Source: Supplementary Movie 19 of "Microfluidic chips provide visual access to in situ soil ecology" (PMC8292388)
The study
The authors let natural soil communities colonise transparent microfluidic chips (silicone, PDMS, on glass), either buried in the field or incubated with soil in the laboratory, and watch microbes, small animals, minerals and water in the artificial pores, which are about 7 µm high.

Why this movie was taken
It records nematodes, protists and fungal hyphae sharing the pore space. The supplement says the chip was initially air-filled and from experiment 3, in which lawn soil from Lund, Sweden, was placed at the chip entrance in the laboratory. Imaging is bright-field on an inverted microscope, without stain. Right panel: the recording; the round structures are chip pillars, nominally 100 µm wide. Left panel: a coloured drawing of the same field, with chip grey (c), water blue (w), hyphae orange (h), microfauna green (m) and unidentified objects black (u). Scale bar 100 µm. No clock is shown and the time of recording after inoculation is not stated; the paper describes its videos generally as real-time.

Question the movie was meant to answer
How do moving soil organisms behave in a pore space that also contains fungal hyphae?

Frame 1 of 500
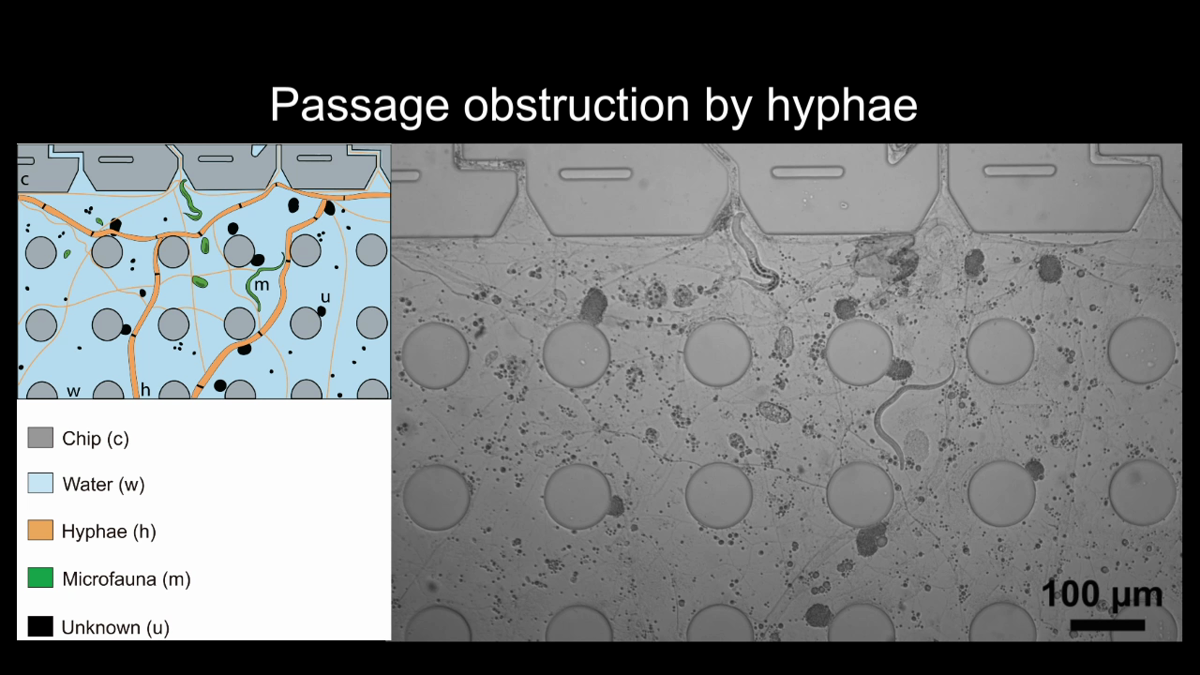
This is a miniature soil food web living in water-filled artificial pores. Fungal hyphae, walled tubes that grow at their tips, thread between the pillars as fine strands and form a fixed network. Two nematodes share the space. In such worms, longitudinal muscles work against a pressurised body cavity and a flexible cuticle, sending bends along the body that produce thrust by pushing on the surroundings. The granular oval cells, roughly 50 µm long, are probably protists, perhaps ciliates, which would swim and graze on bacteria. The many small spheres could be spores, cysts or other cells.

The movie probes whether hyphae obstruct these animals, steer them or give them something to push against.

Water now occupies a chip that began air-filled, so swimmers have a habitat. One nematode extends from a channel mouth with its tapered tail hooked back; the dark granules along its hind half are probably gut contents or stores. The slenderer one lies in an S-bend between pillars, its fine tail toward the upper row. Both look wider than the 7 µm ceiling, so they are probably flattened or lifting the elastic roof, and friction should be high. One frame cannot show whether either is moving or caught.

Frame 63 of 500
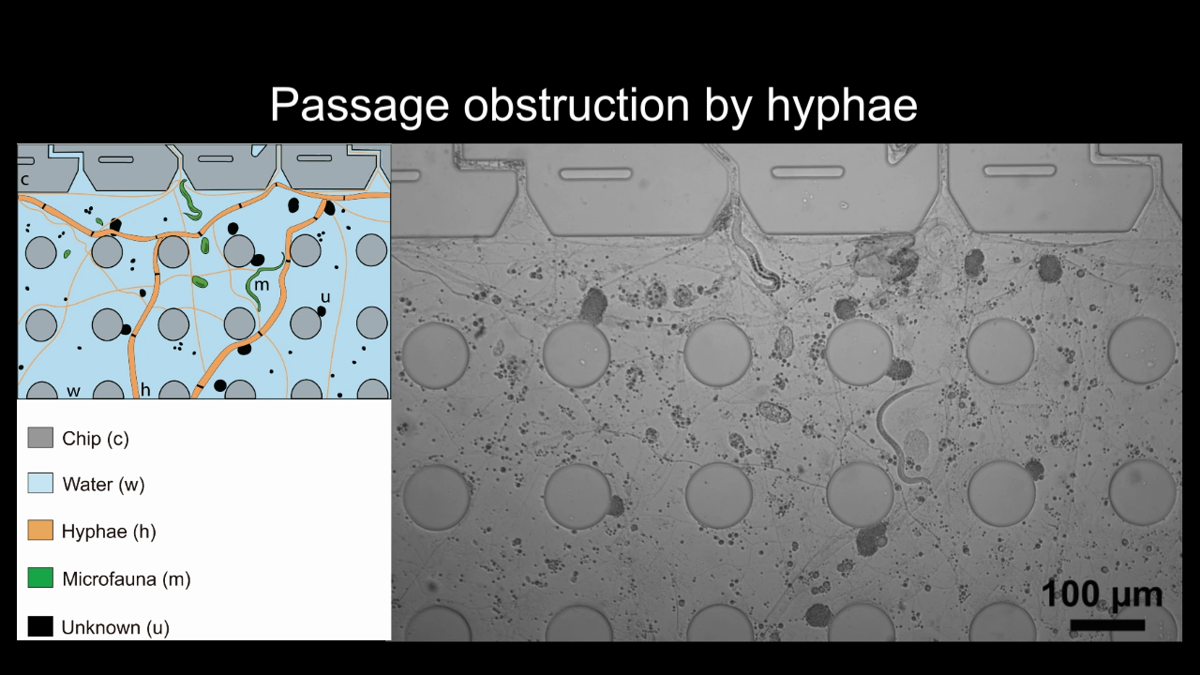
The slender nematode is alive and crawling, slowly, blunt end first. Its front end extends past the lower pillar, then curls away from it into the gap between pillars. Its tail tip stays in almost the same place while the hind body straightens, and slides forward only late in the interval. The main mid-body bend barely shifts, so the body seems to feed through it. The worm gains only about 30–45 µm, a small fraction of its length.

In *C. elegans*, motor neurons contract muscle on one side while relaxing the other, and stretch feedback passes the bend backward; similar circuitry probably works here. The delayed tail could reflect friction against floor and roof, or a hold on hyphae or debris, but no strand is seen stretching.

The larger nematode is alive too: its front end straightens toward the channel, bends sideways and straightens again, swinging about 15 µm, while its tail stays hooked. It is probing rather than crawling. Near pillars farther along the row, two pointed oval cells about 20–25 µm long glide and turn, so these are probably motile protists. The larger granular ovals stay put, so my suggestion of swimming ciliates weakens for them; cysts or resting cells fit better.

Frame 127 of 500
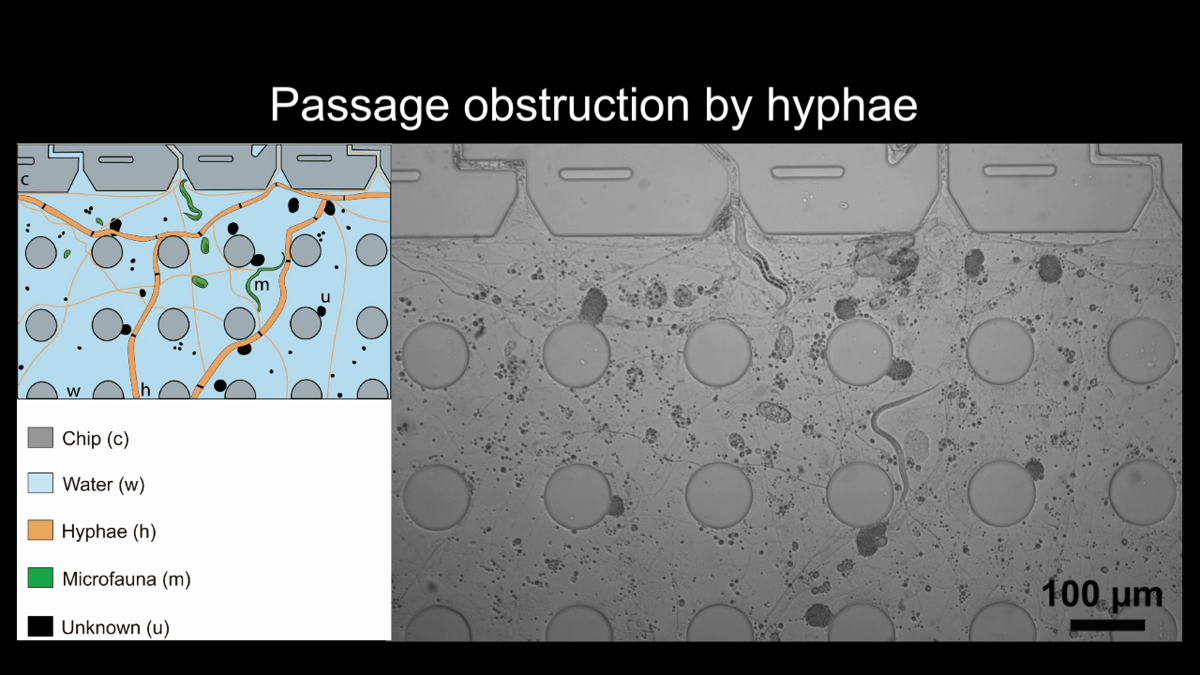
The slender nematode keeps bending but gains almost no ground. It first shifts its tail back by about 30–40 µm, perhaps a brief reversal, then hooks it and sweeps it sideways into the open gap. Its front end uncurls and points down beside the lower pillar, where fine hyphae converge. The tip then stays nearly in place, swinging only a few micrometres across one strand, while bends in the hind body continue. Muscle work is therefore producing posture changes with little net thrust. Hyphae braced against the pillar could be blocking the head, as the movie's title suggests, but the strand under the tip does not visibly shift; wall friction, probing or feeding could look similar.

The larger nematode flicks its hooked tail open and its hind body takes on new curves. Loose small spheres near the tail jump at the same moment, while distant cells and the other worm carry on smoothly. The flick therefore probably drives local water flow in the shallow pore, rather than flow moving the worm. Its forebody remains in the channel mouth, so it may be held there or simply making little effort to leave.

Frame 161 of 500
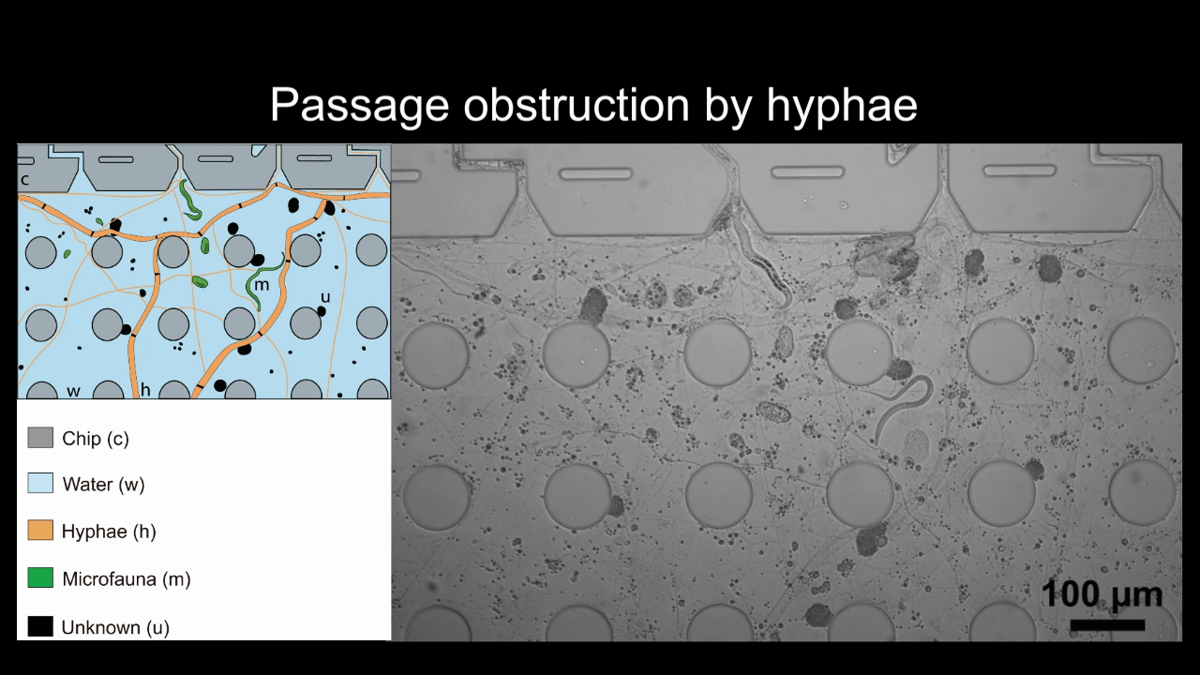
The slender nematode has switched to crawling backward and pulled its head out of the place where it had stalled. The tail leads: it curls toward the dark clump on the upper pillar, then folds back past the body and ends up pointing beneath that pillar. The head stays beside the lower pillar at first, then withdraws about 80–90 µm, mostly in the second half of the interval. The tight hindbody bend stays almost fixed while the body feeds backward around it, so relative to the animal the bend travels from tail toward head, and most of the motion becomes thrust.

In *C. elegans*, a separate set of command and motor neurons drives such reversals, often after touch to the nose. Contact with hyphae or the pillar could be the trigger here, but spontaneous reversal would look the same. The clean withdrawal weakens firm entrapment of the head; a blocked path remains possible. The larger nematode stays in its channel mouth, with little change of posture.

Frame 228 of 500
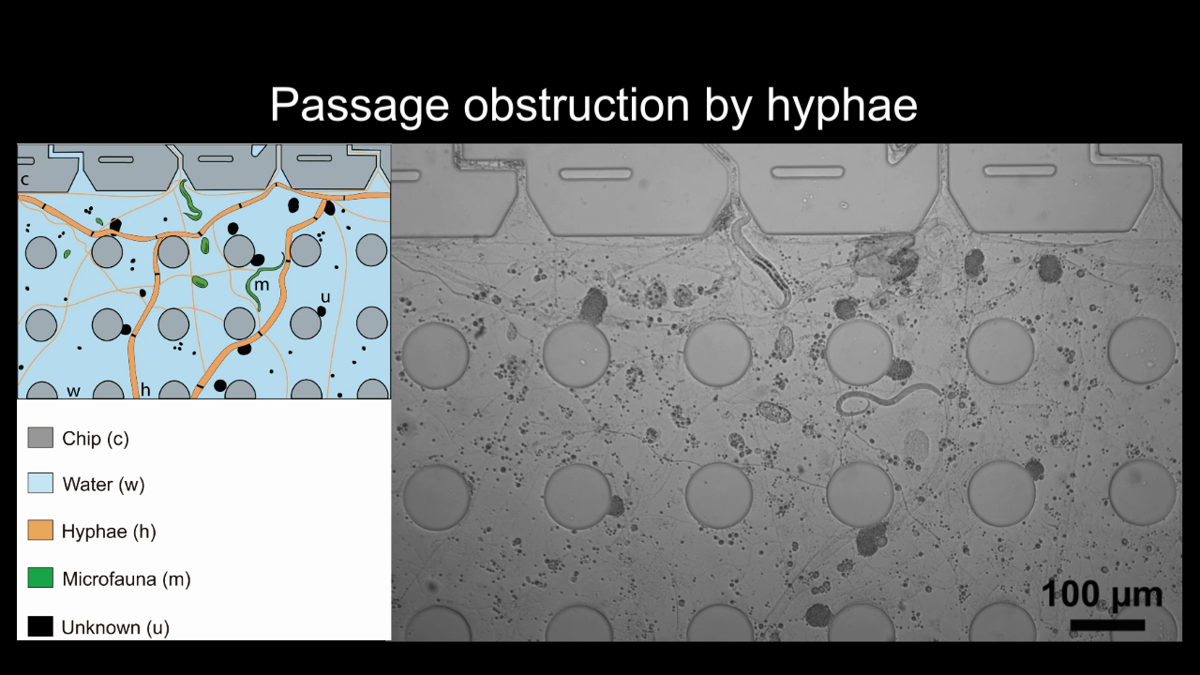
The slender nematode finishes backing away and turns its head toward new ground. Its tail first pushes farther beneath the upper pillar while the head is drawn up into a hairpin. The hairpin then opens, and the head swings from the hind-body side to the opposite side. It sweeps down into the gap and finally lifts toward a cluster of spheres among fine hyphae. In *C. elegans*, a reversal followed by a sharp turn is a standard way to change heading, and this worm probably uses a similar program. Its tail meanwhile tightens into a loop as the hind body slides slightly backward, so it has not resumed forward crawling.

Swinging freely, the head is clearly not snared, but hyphae could still have blocked the earlier route.

The larger nematode also bends its forebody late on, curling its rounded front end inside the funnel below the channel while its tail stays put. That weakens my suggestion that the channel mouth grips its forebody; it seems to be probing from an anchored hind body.

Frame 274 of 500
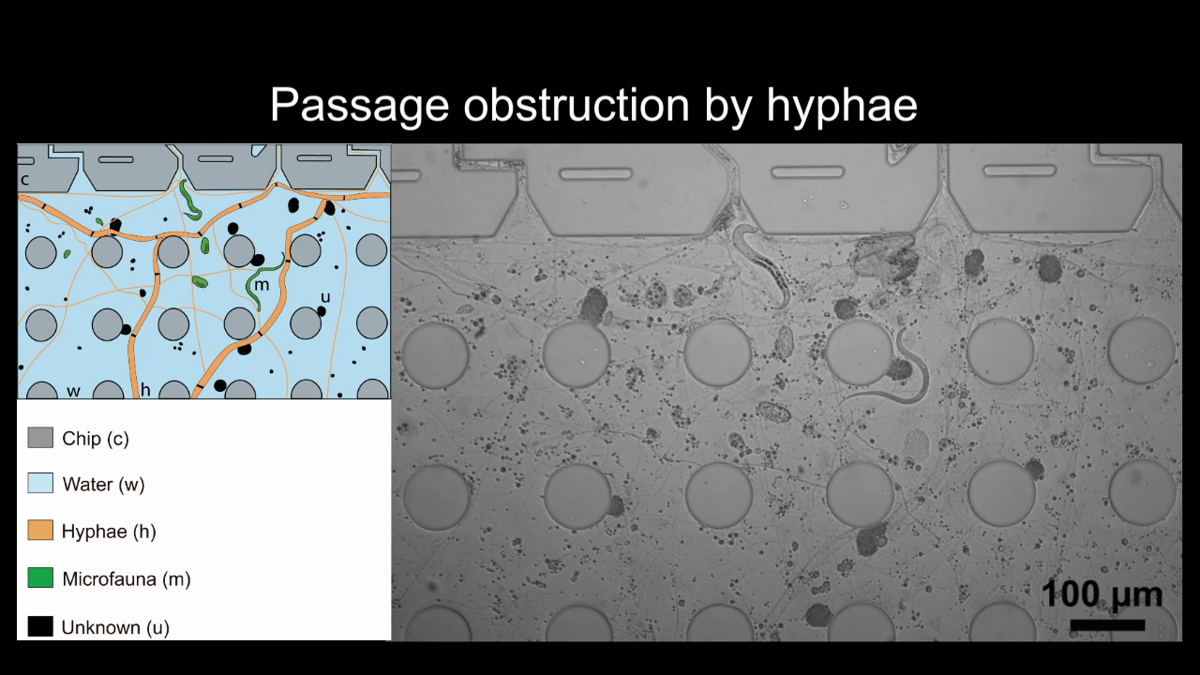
The slender nematode has resumed forward crawling, but on a heading that turns it back from the sphere-and-hypha cluster. Its head first rises, then curls over the dark clump attached to the upper pillar and runs up along that pillar's side. The outer bend around the clump then stays nearly fixed while roughly 70–90 µm of body feeds through it, and the tail slides out of its loop along the path the hind body took. The bend is therefore travelling from head toward tail relative to the animal, with little slip. In artificial post arrays, *C. elegans* pushes off posts and slips less (PMC2430527); the pillar or clump might help here, though contact is not certain.

The drawing places a hypha beside the spot where the head turned back, so obstruction or touch avoidance is plausible, but no strand visibly bends.

Farther along the row, one of the two small protists meets the thick hypha that runs along the pillar tops. It does not cross, but turns and follows the strand's near side, so here the hypha may be steering it. The larger nematode tightens its forebody into a hook inside the funnel while its tail stays put, still probing without travelling.

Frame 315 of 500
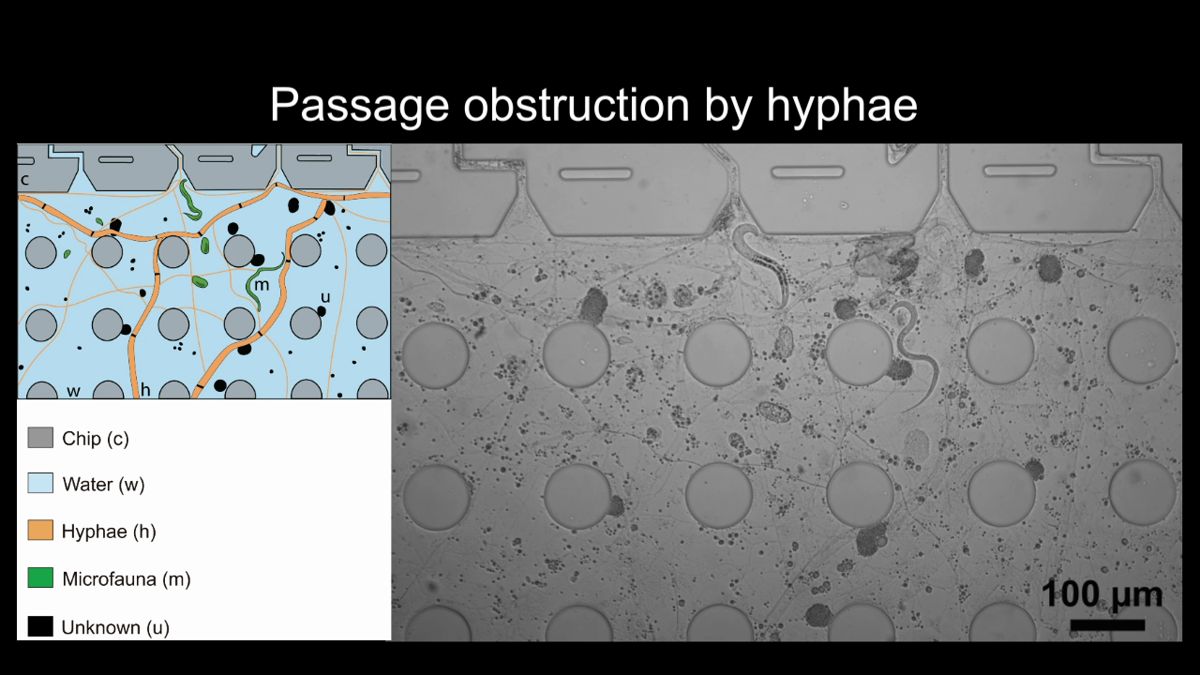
The slender nematode is still crawling forward, travelling up the pillar's flank and then turning its head toward the pillar's upper side. Its head rises past the pillar's flank early on, then hooks over toward the dark clump above. The tip advances only about 40–50 µm, while the tail travels roughly 85 µm out from beneath the pillar. The front of the body is therefore bunching into a deeper S as the rear catches up.

The bends beside the pillar and around the lower clump stay nearly in place while the body slides through them, which fits low-slip thrust against a surface, though friction with floor and roof could suffice. The tail follows the body's path at first, then swings sideways late, so the coupling is imperfect. The head's slowing and turn could be steering or blockage by hyphae near the pillar, but no strand visibly deflects.

The second small protist does get past the thick hypha: it slips across the strand beside the clump on a pillar farther along the row, emerging on the near side. The same kind of strand is therefore not a complete barrier to a cell this small. The larger nematode holds its hooked forebody and tail tip in place, while its hind body bows sideways by roughly 10 µm.

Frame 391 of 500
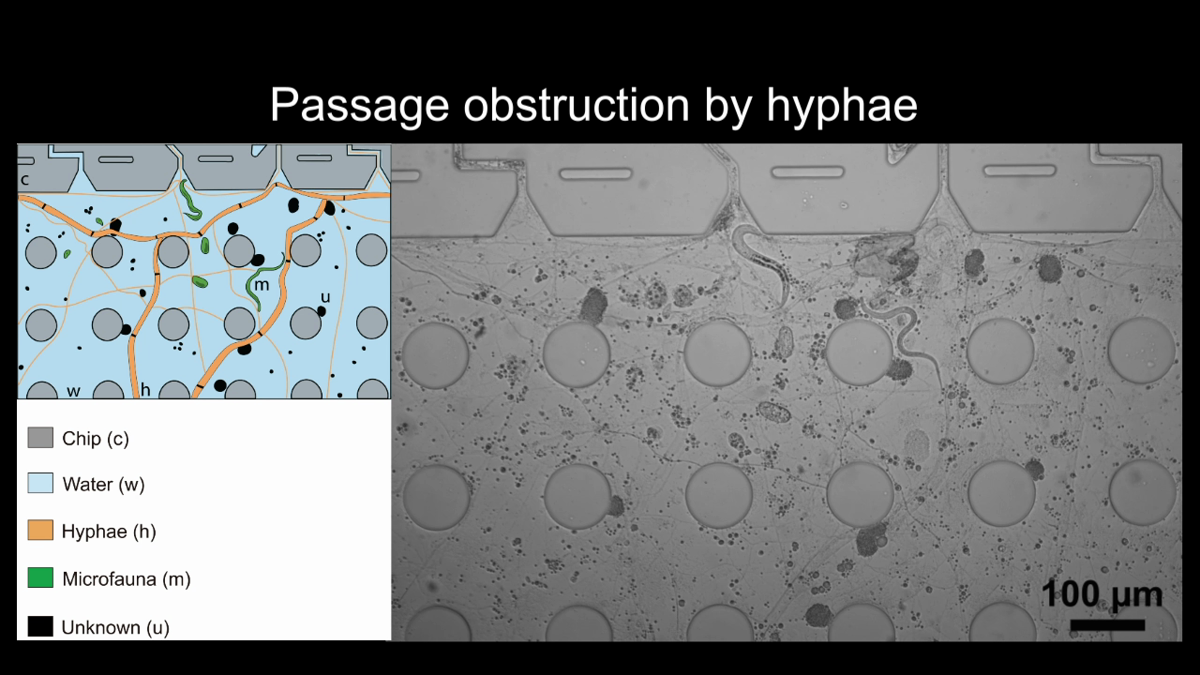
The slender nematode pushes on around the pillar, then stalls at the dark clump on the pillar's upper side. The head reaches the clump's edge after about 45 µm, in the first half of the interval. It then turns away from the pillar and noses some 25–30 µm into the gap between the clump and neighbouring debris, before drawing back slightly. Meanwhile the tail swings outward and draws up toward the lower clump, with little further progress of the body as a whole. If the head is blocked, thrust from behind could be buckling the forebody, but active probing of the clump's edge looks at least as likely. The clump, the debris or hyphae around them could be the barrier, since no strand visibly deflects.

A small teardrop-shaped protist shows what a flexible cell can do at a hypha. Near a pillar farther along the row, it turns into the thick strand, narrows to get under or over it, and emerges on the other side. A gap must remain between strand and floor or roof, and the cell's deformable body lets it use that gap. The other small protist glides out of view. The larger nematode stays with its forebody hooked and its tail in place.

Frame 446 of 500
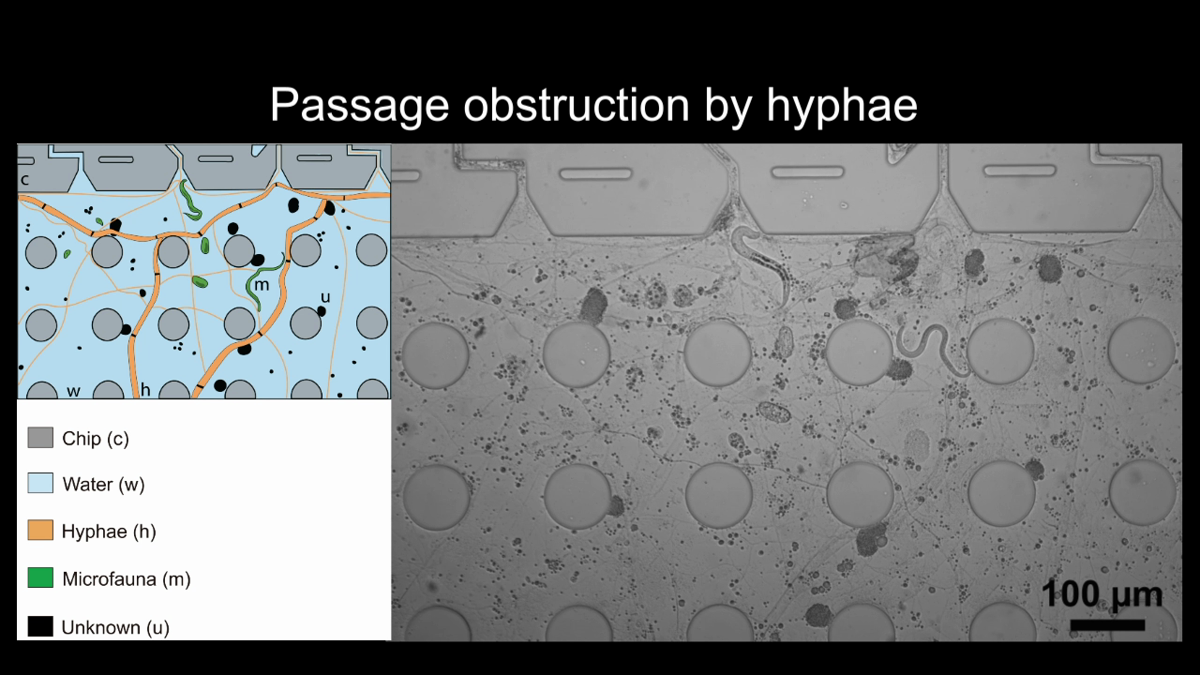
The slender nematode answers its stall at the clump with a second reversal. Its head slips backward from the top of the pillar to the flank, while the tail leads across the gap to the neighbouring pillar. The bend beside the lower clump holds its place as roughly 80–100 µm of body feeds back through it, so the bend again travels tail to head with little slip.

The tail makes most of its advance early, then stays close to the second pillar while the rest keeps arriving, and the hind body folds into a deeper wave. That pillar probably blocks the tail, though active bending could contribute. The freed head sweeps up toward the debris, then away and back to the pillar flank, so it was not snared.

Stall followed by retreat has now occurred twice, which fits an escape response to contact. It does not show whether hyphae, clump or pillar was the barrier, and no strand visibly deflects. The teardrop-shaped protist lingers beside the thick hypha it crossed, pokes part of its body back across the strand, then draws most of it back, so crossing is not effortless even for this cell. The larger nematode keeps its forebody hooked and its tail fixed.

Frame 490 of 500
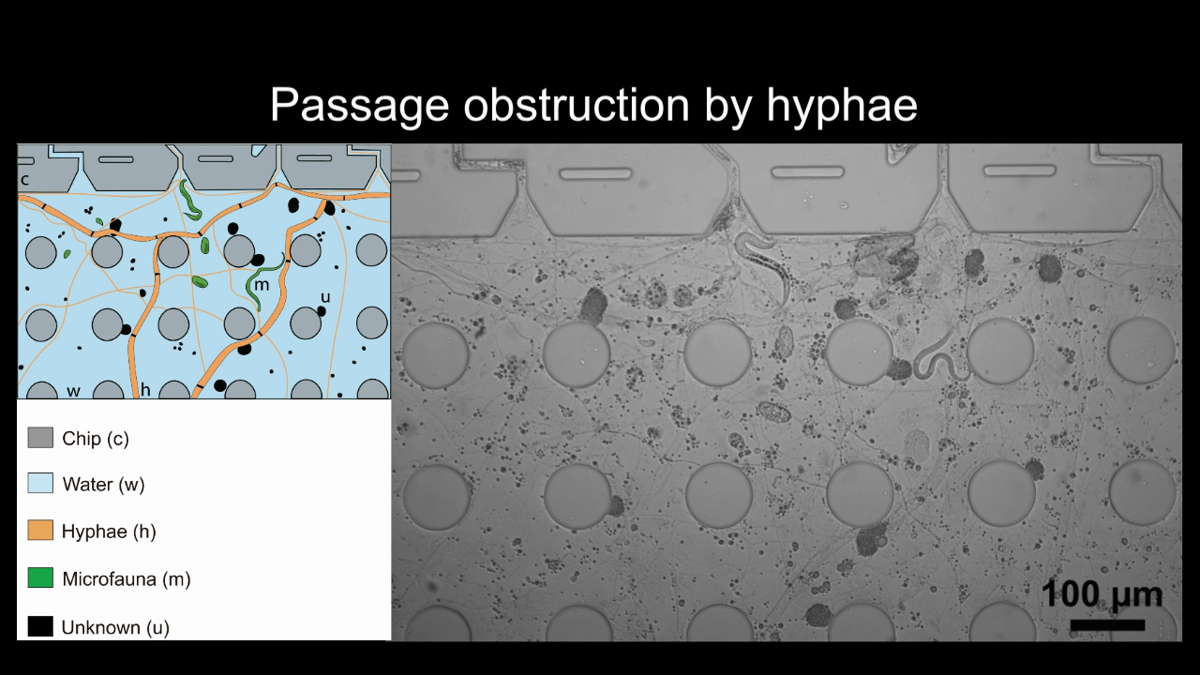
The slender nematode follows its second retreat with another turn, moving its head away from the pillar where it stalled. At first its head slides down the flank toward the lower clump, withdrawing along the curve the body already made. The head then leaves the pillar, curls into a hairpin in the open gap, and opens late to point up and across toward the neighbouring pillar. Its tail stays close to that pillar throughout, so the hind body bunches into tight folds rather than travelling on.

Reversal and then reorientation was also the order after the first stall. In *C. elegans*, touch to the head triggers a reversal that is followed by a deep turn (PMC3614513), so a similar escape or local-search program becomes more plausible. Forward crawling on the new heading has not clearly begun. The worm can bend and retreat freely but remains in the same gap, so restricted passage fits better than entanglement. Still no hypha visibly deflects, and the clump, pillars and shallow ceiling remain alternatives.

The teardrop-shaped protist crosses back over the thick hypha. Its body pinches to a narrow waist at the strand and nudges a small sphere aside by a few micrometres, then swims free: squeezing, rather than turning back, is its way past. The larger nematode folds its hooked head about 20 µm farther back along its body, with its tail in place.

